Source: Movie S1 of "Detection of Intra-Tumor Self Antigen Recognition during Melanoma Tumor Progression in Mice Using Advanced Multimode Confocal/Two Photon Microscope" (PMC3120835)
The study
The authors built a fast microscope that combines two-photon fluorescence with confocal reflectance (backscattered infrared laser light). They use it in living, anaesthetised mice to follow CD8+ T cells in B16 melanoma tumors and in the tumor-draining lymph node. Pmel-1 T cells carry a receptor for the melanoma self antigen gp100.

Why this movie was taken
It illustrates video-rate imaging with fluorescence and reflectance together. 30 million GFP-Pmel-1 T cells were transferred into a mouse bearing a YFP-B16 tumor, and the tumor-draining lymph node was imaged one hour later at a single plane. Red: GFP-Pmel-1 T cells. Blue: reflectance, which needs no dye and shows tissue and unlabeled cells. White lines, present in the first frame but not the last, outline high endothelial venules (labelled HEVs); white arrows are also author annotations. Stated as real time, 20 frames per second; no clock or scale bar is visible in the frames supplied, and the file's frame count may not match the caption's timing.

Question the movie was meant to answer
What do labelled T cells and unlabeled cells do in and around the outlined vessels over the recording?

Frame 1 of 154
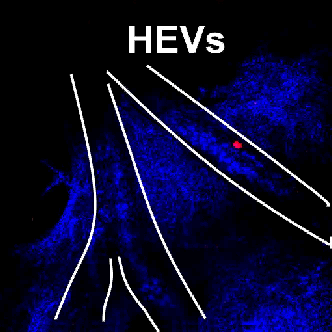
The tumor-draining lymph node is receiving cells from the blood through its high endothelial venules, and one hour after transfer a GFP-Pmel-1 T cell is already present in one of them. In lymph nodes generally, L-selectin on lymphocytes catches on sugar ligands of the tall endothelial cells, so the cells roll along the wall. Chemokines such as CCL21, acting through CCR7, then activate the integrin LFA-1, which grips ICAM-1 and stops the cell before it crosses into the node. How well the transferred cells do this depends on their L-selectin and CCR7, which this movie does not report.

The single compact, rounded T cell lies within the oblique venule, close to one outlined wall, a position that fits wall contact, although one still frame cannot separate rolling, arrest and free flow. Beside it, a granular reflective band fills the middle of the vessel, probably unlabeled blood cells in the lumen. The neighbouring venule, which forks, holds scattered reflective material but no clear labelled cell, and the tissue between the vessels also backscatters. No obvious T cell sits in that tissue, so entry into this plane is not yet evident. Video-rate imaging will test which cells stream past and which stay at the wall.

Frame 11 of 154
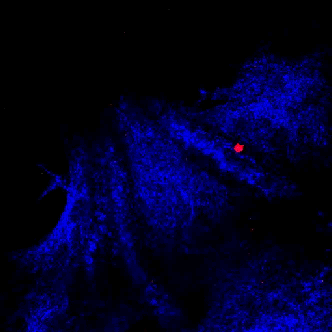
The T cell is probably held by the vessel wall, but the evidence covers only an instant. The first ten frames are one held image, so a single new picture, about 0.05 s at the stated rate, separates this view from the last. The only labelled cell shifts by less than half its own width and stays rounded, and the neighbouring tissue shifts by a similar or larger amount, so the vessel moved and the cell moved with it. Free flow, left open earlier, is less likely, because blood would normally carry an unattached cell along the vessel. Firm LFA-1 arrest and slow L-selectin rolling both still fit.

The T cell remains in the dark margin between the reflective core and the wall, outside the main stream. That core has a different grain and outline now, which fits unlabeled blood cells flowing through, although no single cell can be followed across this gap. In the forked venule, small rounded reflective bodies stand out near one wall, perhaps unlabeled leukocytes. The T cell shows no flattening or crossing into the tissue.

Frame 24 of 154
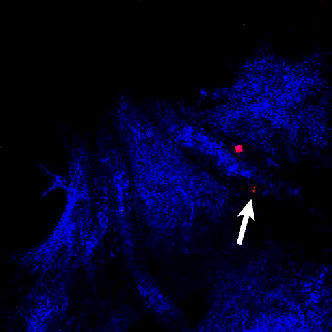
The T cell is now best read as firmly arrested. It holds its place beside the reflective core for another 13 frames, about 0.65 s if playback is real time, and the surrounding tissue keeps its pattern. In lymph node venules generally, a rolling lymphocyte would cover several cell widths in that time, so integrin grip, probably LFA-1 on ICAM-1, fits better than slow rolling. The cell stays rounded, with no sign of crossing.

Blood keeps flowing past it: the granular reflective core reshapes from frame to frame in both venules while the tissue between them does not. The rounded bodies in the forked venule also change, so most are probably passing cells rather than the wall-held leukocytes I suggested.

A second labelled T cell may be arriving. A small cluster of GFP signal, marked by the authors' arrow, appears abruptly near the opposite side of the oblique venule. It is far smaller than the arrested cell, perhaps a cell edge entering the plane, and its motion is not yet readable.

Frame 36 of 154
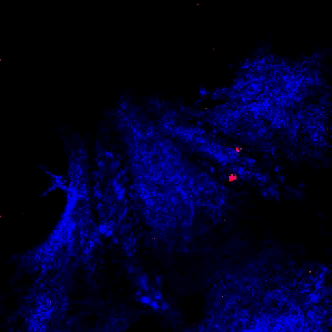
A second GFP-Pmel-1 T cell is now probably rolling along the oblique venule. The faint signal noted earlier was this cell coming into the plane: it fills out to a rounded body and travels about three cell widths along the wall opposite the first cell. The image is held from frame 24 to 30 under the authors' arrow, so this takes only about 0.3 s at the stated rate. Most of the distance is covered in the first 0.15 s, at well over 100 µm per second for a typical lymphocyte; over the last three frames it advances only about half a width. A fast glide followed by a near stop is what brief L-selectin bonds would produce as they catch a passing cell, and the slow phase could be a pause between bonds or the start of integrin arrest.

The first T cell keeps its position while its signal shrinks to a small remnant from frame 34. The reflectance of the surrounding tissue begins to change with it, slightly weaker between the vessels and stronger at the tissue beyond, so the imaged plane is probably moving off the cell; loosening of its grip is not needed to explain the fading. Reflective cells keep changing in both lumens.

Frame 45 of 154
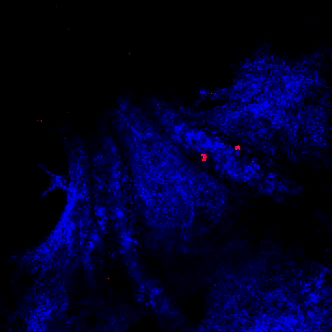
The second T cell has resumed rolling after a pause, so the slowdown noted earlier was not the start of lasting arrest. It barely advances for three frames, creeps about one cell width over the next three, then covers roughly three widths in the last three, about 0.15 s at the stated rate. It keeps to the dark margin along the wall throughout. Such uneven speed is what L-selectin bonds forming and breaking under flow would produce, with too little integrin engagement to hold the cell. A brief detachment during the fast stretch is also possible. Its travel probably marks the downstream direction, toward the end of the vessel nearer the forked venule.

The first T cell has not left: its GFP signal almost disappears around frames 38–41 and has only partly returned, while its position hardly changes. The tissue between the vessels dims and the deeper margin brightens over the same frames and then both return, so the plane moved off the cell and back, probably with breathing or pulse. Firm arrest remains the better reading. The two cells thus show different adhesion states on opposite sides of one venule, while unlabeled blood cells keep reshaping the core between them. Neither has visibly crossed into the tissue.

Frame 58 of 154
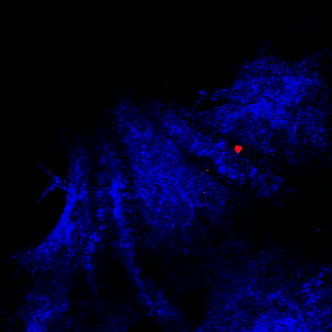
The rolling T cell has left the imaged plane, while the first T cell stays bound to the wall. The rolling cell dwindles, then a labelled body, probably the same cell, sits about two to three widths away along the same wall. No labelled cell remains there from frame 50 on. It crossed the field in about 1 s at the stated rate, some ten cell widths per second on average or roughly 75 µm per second, fast for rolling and probably held only by short-lived L-selectin bonds. It was then swept off, or rolled out of focus around the curved wall. Nothing shows it crossing the endothelium. A smaller GFP cluster just beyond it appears in a single frame, perhaps another T cell passing through.

The unlabeled blood in this vessel runs the same way, toward the forked venule: over the recording so far, patterns in the reflective core reappear one to a few cell widths farther along in the next frame. The T cell was therefore travelling with the blood but clearly slower than it.

The first T cell dims and recovers again without changing place, which supports focus fluctuation over loosening. It has now held for about 2.1 s, leaving out the held images. Arrest is likely, but its durability remains untested.

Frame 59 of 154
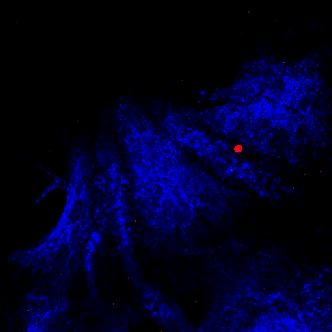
The adhesion state of the remaining T cell has not changed: it keeps its place and rounded shape at the wall of the oblique venule over this single frame, about 0.05 s at the stated rate. So short an interval adds almost nothing to the case for lasting arrest.

The tissue around it does change: reflectance between the vessels strengthens, the lower tissue weakens and the fibre-like strand at the margin begins to fade, so the imaged plane has moved slightly in depth. The reflective core and the strand in the forked venule also look different, but in this frame part of that difference may come from the new depth rather than from blood replacing blood. The T cell shines as a full, compact body in the new plane, which probably passes nearer its middle. No new labelled cell has entered; the isolated GFP-channel specks also lie outside the tissue and are probably detector noise.

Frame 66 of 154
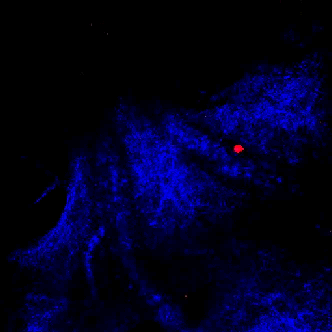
The arrested T cell keeps its grip in the oblique venule while the imaged plane drifts slowly through the node. Over about 0.35 s at the stated rate, tissue between the vessels grows brighter, the margin strand fades and the T cell's outline becomes slightly larger, all consistent with a plane moving toward the cell's middle rather than with spreading. It has now held for about 2.5 s in total.

In the forked venule, the reflective strand in the longer arm runs nearly continuous and beaded, then breaks into short pieces and thins, while the shorter arm keeps a bright row of cells. Clusters of unlabeled blood cells separated by plasma-rich gaps would look like this, but the drift could also move one arm partly out of the plane, so the unequal dimming is weak evidence for uneven flow. In the oblique venule the core packs into a dense band and then loosens again beside the T cell. The T cell shows no lasting spreading or crossing, and no other labelled cell arrives.

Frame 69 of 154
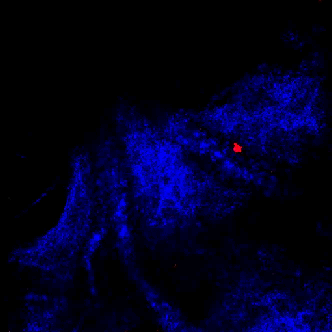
Blood cells reappear in the longer arm of the forked venule. That arm was sparse, but one frame later it holds bright reflective clumps near the fork, and by the end separate clumps follow one another there. A gap that closes within about 0.05–0.15 s at the stated rate fits moving blood better than a lasting blockage, although the plane is still drifting in depth and could bring some of these cells into view.

In the oblique venule, the core packs into a band, breaks up and then thins to a beaded row, while a dark margin persists on both sides. Flowing red cells generally crowd toward the vessel axis, so this margin is probably cell-poor plasma plus the weakly reflecting tall endothelium.

The T cell holds its place in that margin, now for about 2.65 s. Its GFP outline is larger than before and bears a small bump in the last two frames; both come as the surrounding tissue changes with depth, so neither is evidence of spreading, crawling or crossing.

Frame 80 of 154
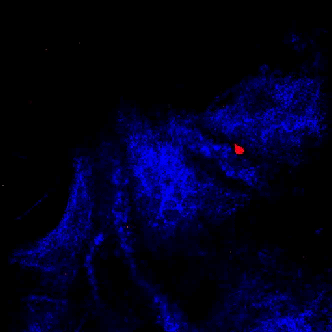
The T cell stays arrested while blood cells pass, now for about 3.2 s in total at the stated rate. It ends a fraction of its width from where it was, and landmarks in the neighbouring tissue shift a little in the same direction, so it is most likely moving with its vessel rather than creeping along the wall. Its outline is large and slightly pointed toward the end. The imaged plane is still drifting, since tissue between the vessels brightens and the margin strand is nearly gone, so a section through a different level of the cell explains this better than polarization or crossing.

Blood in the longer arm of the forked venule flows toward the fork. At frames 72–74 a bright clump at the far end advances up the arm with an empty stretch ahead of it, and by 76 bright cells reach the part near the fork. The arm thins and refills more than once, as intermittent cell-rich and plasma-rich stretches would produce.

In the oblique venule, the reflective core narrows and widens repeatedly, finally reaching almost to the T cell's side. Passing blood cells may jostle or press against it without dislodging it, though depth drift could also widen the core. No second T cell arrives.

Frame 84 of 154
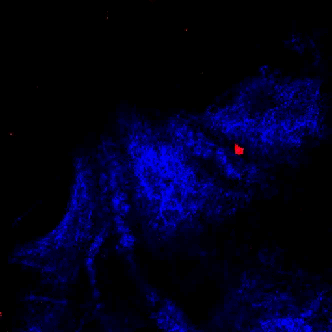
The arrested T cell keeps its grip as blood streams by. Over these four frames, about 0.2 s at the stated rate, it holds its place against the wall, for about 3.4 s in total.

The small point on the T cell has lasted through all of these frames, on the same side and roughly along the venule axis, while its width varies. The imaged plane has been drifting in depth and is now farthest from where the recording began, so a different section through the cell is the simplest explanation. A short membrane protrusion, or a part of the cell pulled out by flow against its adhesive bonds, is possible but cannot be told apart from this, and the body has not spread or crossed the endothelium.

Beside the T cell, the unlabeled blood cells form a dense band, thin to separate clumps, then line up as a beaded row. In the longer arm of the forked venule, a nearly continuous stream gives way to a compact clump with a sparse stretch beyond it. Both fit uneven flow. No other labelled cell arrives.

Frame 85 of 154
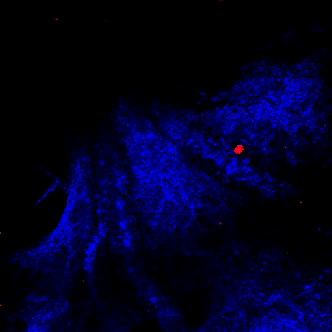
The T cell most likely remains arrested, because GFP signal of similar size sits at the same place on the wall of the oblique venule. The point on the cell has gone and its outline is compact and rounded again. That weakens a protrusion or a part pulled out by flow as its cause, and nothing indicates spreading or crossing.

The tissue between and around the vessels changes its pattern abruptly at the same moment: the region between the vessels dims and the fibre-like strand at the tissue margin is clear again. The imaged plane has jumped back close to where it was before the slow drift. A refocus or a cut in the recording fits a full return in one frame better than breathing does, so the total holding time is less certain from here.

The reflective core now runs farther along the oblique venule past the T cell. Unlabeled blood cells may have filled that stretch, but the shifted plane could equally have revealed it, so this is not good evidence of flow.

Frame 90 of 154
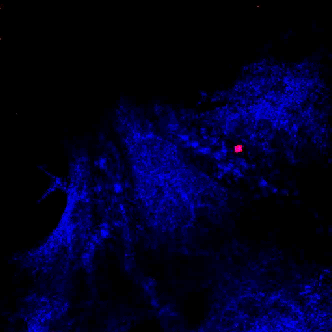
The arrested T cell still holds its place on the wall of the oblique venule, and it has begun to backscatter light itself. From frame 88 on, reflectance appears inside its GFP outline and strengthens over three frames. Because the signal stays within the T cell while the blood beside it rearranges, it probably comes from the T cell's own membrane or nucleus rather than a passing cell. A drifting focal plane is the likeliest cause, since the strand at the tissue margin also gains a clear second branch. The T cell does not flatten or cross, so this is not evidence of activation.

An unlabeled cell may also be entering along the opposite wall of the same venule. A small reflective body comes into view beyond the T cell, in the dark margin there, and shifts only slightly per frame toward the forked venule, far more slowly than the blood. Other rounded bodies beside it move faster and soon merge with the core.

In the oblique venule, unlabeled blood cells pack into a broad band, then thin to a beaded row and finally to separate clumps. Rounded bodies stand out in the upper forked venule at about the same time. Cell-poor blood could explain both, but the depth drift may also expose individual cells. No other labelled cell arrives.

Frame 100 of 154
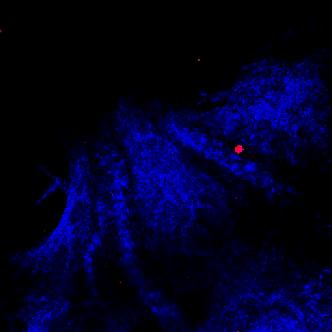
An unlabeled cell is now creeping along the wall of the oblique venule opposite the arrested T cell. The small reflective body in the dark margin advances about two cell widths toward the forked venule over this interval, 0.5 s at the stated rate, at a steady pace of about 30 µm per second for a lymphocyte-sized cell. It moves with the blood but much more slowly, so it is probably a leukocyte rolling on the endothelium, perhaps one of the mouse's own lymphocytes; reflectance cannot give its type.

Cell-rich blood has returned to both venules. In the oblique venule, the separate clumps merge into a broader band within two frames, and by the end a dense core reaches past the T cell. The longer arm of the forked venule fills later: it is still sparse at frame 93, holds a clump at its far end by 95 and carries a nearly continuous stream from 97, as flow toward the fork would fill it. The tissue between the vessels keeps its pattern, so the earlier sparse phase was more likely plasma-rich blood than depth drift. The staggered filling suggests that each vessel receives its cells separately.

The T cell's own backscatter largely fades by frame 93; a small focus change or a cell briefly overlapping it is possible. It holds its place for another 0.5 s, without lasting spreading or crossing.

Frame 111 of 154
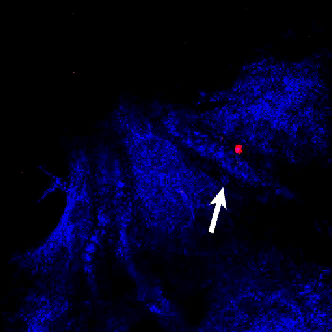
An unlabeled cell keeps rolling along the wall of the oblique venule opposite the arrested T cell, and the authors' arrow now points to it. The small rounded reflective body has advanced another two cell widths or so in about 0.55 s at the stated rate, always in the dark margin and always toward the forked venule. Blood in the core beside it changes completely from frame to frame, so this cell is being slowed by contact with the wall. In lymph node venules generally, L-selectin bonds slow lymphocytes in this way; here the cell's identity and its bonds are guesses. It is steadier and slower than the GFP-labelled T cell that passed along this wall earlier.

The arrested T cell holds its place for about 4.75 s in total if no time was cut. It stays compact, with no spreading or crossing. Its backscatter reappears briefly at frames 107 and 111 and is weak or absent between, so small focus changes or overlapping blood cells explain it better than a lasting change in the T cell.

Unlabeled blood cells still arrive unevenly. In the oblique venule the core breaks, refills by frame 104, breaks again at 107 and is continuous at 109. The forked venule's longer arm is well filled through 107, then sparse by 111.

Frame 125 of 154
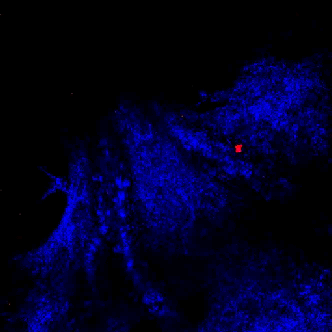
The unlabeled cell that the arrow marked continues to roll along the wall opposite the arrested T cell. It is now clearest, a rounded body about the size of the T cell, and advances about two cell widths toward the forked venule. Frames 111 to 116 are one held image, so this takes about 0.45 s at the stated rate, the same pace of roughly 30 µm per second as before. A steady crawl of this kind, well below the speed of the blood, fits rolling with bonds that are renewed continuously; the movie does not show which receptors carry it, or whether the cell is a lymphocyte.

The T cell is still arrested on its own wall, for roughly 5.2 s in total if no time was cut. Its notched outline at the end is within its usual flicker, with no spreading or crossing. The hold fits sustained integrin adhesion but is still only seconds long.

Other unlabeled blood cells keep streaming past unevenly. By frame 118 they fill the oblique venule past the T cell; at 120 the densest stretch lies beside and beyond the T cell; at 123 the core is broken, and by 125 a broad band fills the stretch nearer the forked venule. The forked venule's longer arm refills, stays nearly continuous through 123, then separates into rounded clumps.

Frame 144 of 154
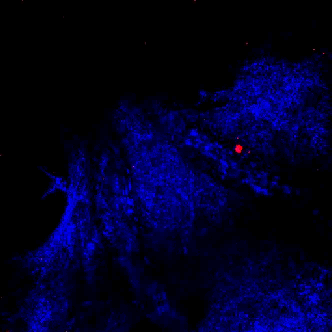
The rolling unlabeled cell has gone from view, while the T cell remains arrested in the oblique venule. The unlabeled cell is bright at frames 126–127, then seems to move faster for two or three frames and fades by about 130. It may have let go and been carried on by the blood, but the T cell's GFP also drops to a remnant at 130 and recovers within two frames, so a brief change of depth could have hidden both. In all it was followed for about 2 s over seven cell widths or so, without stopping or crossing.

The T cell holds the same place beside the wall for another 0.95 s at the stated rate, about 6.15 s in total if no time was cut. Its notched outline looks compact again from frame 135 on, so the notch was not a lasting shape change. This remains consistent with integrin adhesion resisting flow, though not with entry into the node.

Other unlabeled blood cells keep passing in uneven stretches. In the oblique venule, a dense stretch ends near the T cell at frame 128, a continuous stream runs past it by 131, and by 144 it has loosened into clumps reaching well beyond. The forked venule's longer arm stays well filled through 138, then is sparse by 144, while the shorter arm retains a bright clump; the plane is shifting again by then, so depth may add to the contrast. No second labelled T cell arrives.

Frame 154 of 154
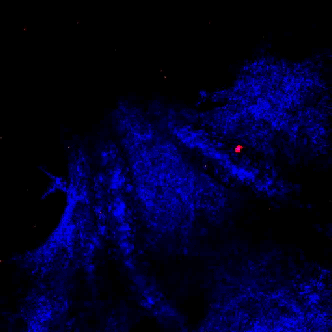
The T cell stays arrested to the end of the recording, about 6.65 s in total at the stated rate if no time was cut. It keeps its place at the wall of the oblique venule while its outline and backscatter only flicker, and it neither spreads nor crosses. Integrin adhesion, probably LFA-1 on ICAM-1, remains the likely hold. T cells in another lymph node study took about 1.5 min to cross the endothelium (PMC9715433), so no entry could be expected in this time.

A cluster of unlabeled cells travels along the oblique venule on the side opposite the T cell at frames 145–148, toward the forked venule, and covers less distance with each frame. Some of its cells may be touching the wall and slowing. The core then breaks into clumps by 152, and a dense band passes the T cell at 154 without dislodging it.

In the forked venule, the shorter arm holds bright clumps through frame 149 while the longer arm is sparse; both are filled by 152, and at 154 the longer arm carries the larger clumps. Blood in the longer arm runs toward the fork, so the arms probably merge there and each delivers its own uneven stream. The plane was also shifted in depth until about 151, which could exaggerate the sparse phase.

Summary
Lymph nodes recruit blood lymphocytes through high endothelial venules. In other studies, L-selectin supports rolling, chemokines such as CCL21 activate LFA-1, and LFA-1 stops the cell before it crosses (PMC8024898). Here, three cells met the wall of the oblique venule in different ways. One GFP-Pmel-1 T cell stayed at the wall throughout and moved only with its tissue, so integrin arrest is likely. A second T cell came into view at frames 23–24, ran unevenly along the opposite wall for about 1 s at roughly 75 µm per second for a lymphocyte-sized cell, and was gone by frame 50. An unlabeled cell later rolled along that same wall, from about frame 90 to 129, steadily and at less than half that speed; the authors' second arrow marks it. Other unlabeled cells streamed past in dense and sparse stretches. No cell visibly crossed into the node.

Two limits apply. Frames 1–10, 24–30 and 111–116 are held images, so the file contains about 6.65 s of recording at 20 frames per second. The imaged depth also drifted from frames 57 to 84, jumped back at 85, and moved briefly around 35–41, 130 and 144–151. The first T cell's changes in GFP size follow this depth, so they are not changes of shape or grip.

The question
The movie answers much of it. A labelled T cell stays at the wall (frames 1–154). A second labelled T cell rolls or repeatedly tethers, with a near stop around frames 33–39 and a faster stretch at 42–45. An unlabeled cell, probably a leukocyte, rolls at about four cell widths per second. The remaining unlabeled cells flow with the blood toward the forked venule, in the same direction as both rolling cells, and in the forked venule's longer arm they flow toward the fork. Patterns shift by about one to two cell widths per frame, very roughly 150–350 µm per second, but most individuals cannot be matched, so this may be too low. Crossing, movement within the node and longer arrest remain untested; T cells elsewhere took about 1.5 min to cross the endothelium (PMC9715433). Three wall-bound cells are too few to give typical behaviour.

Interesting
First, cells in one venule behaved differently: arrested on one wall, rolling fast or slowly on the other (frames 1–129). Local chemokine, or differences in L-selectin, CCR7 or LFA-1 activity, could explain this. The difference is secure, its cause unknown. Longer imaging of many cells, with LFA-1 or L-selectin blocked, would test it.

Second, reflectance alone revealed a rolling cell without any label (frames 90–129). It may be one of the mouse's own lymphocytes entering by the same route as the transferred cells. I am confident of the slow wall-bound motion and unsure of the cell type. Labelled host lymphocytes or neutrophils would settle it.

Third, the oblique venule refilled before the longer arm of the forked venule (frames 93–100, at stable depth). Blood cells may reach each vessel separately, which could vary the chances of wall contact. I am moderately sure of the unevenness and less sure of its source. Plasma dye, labelled red cells and faster line scans would help.

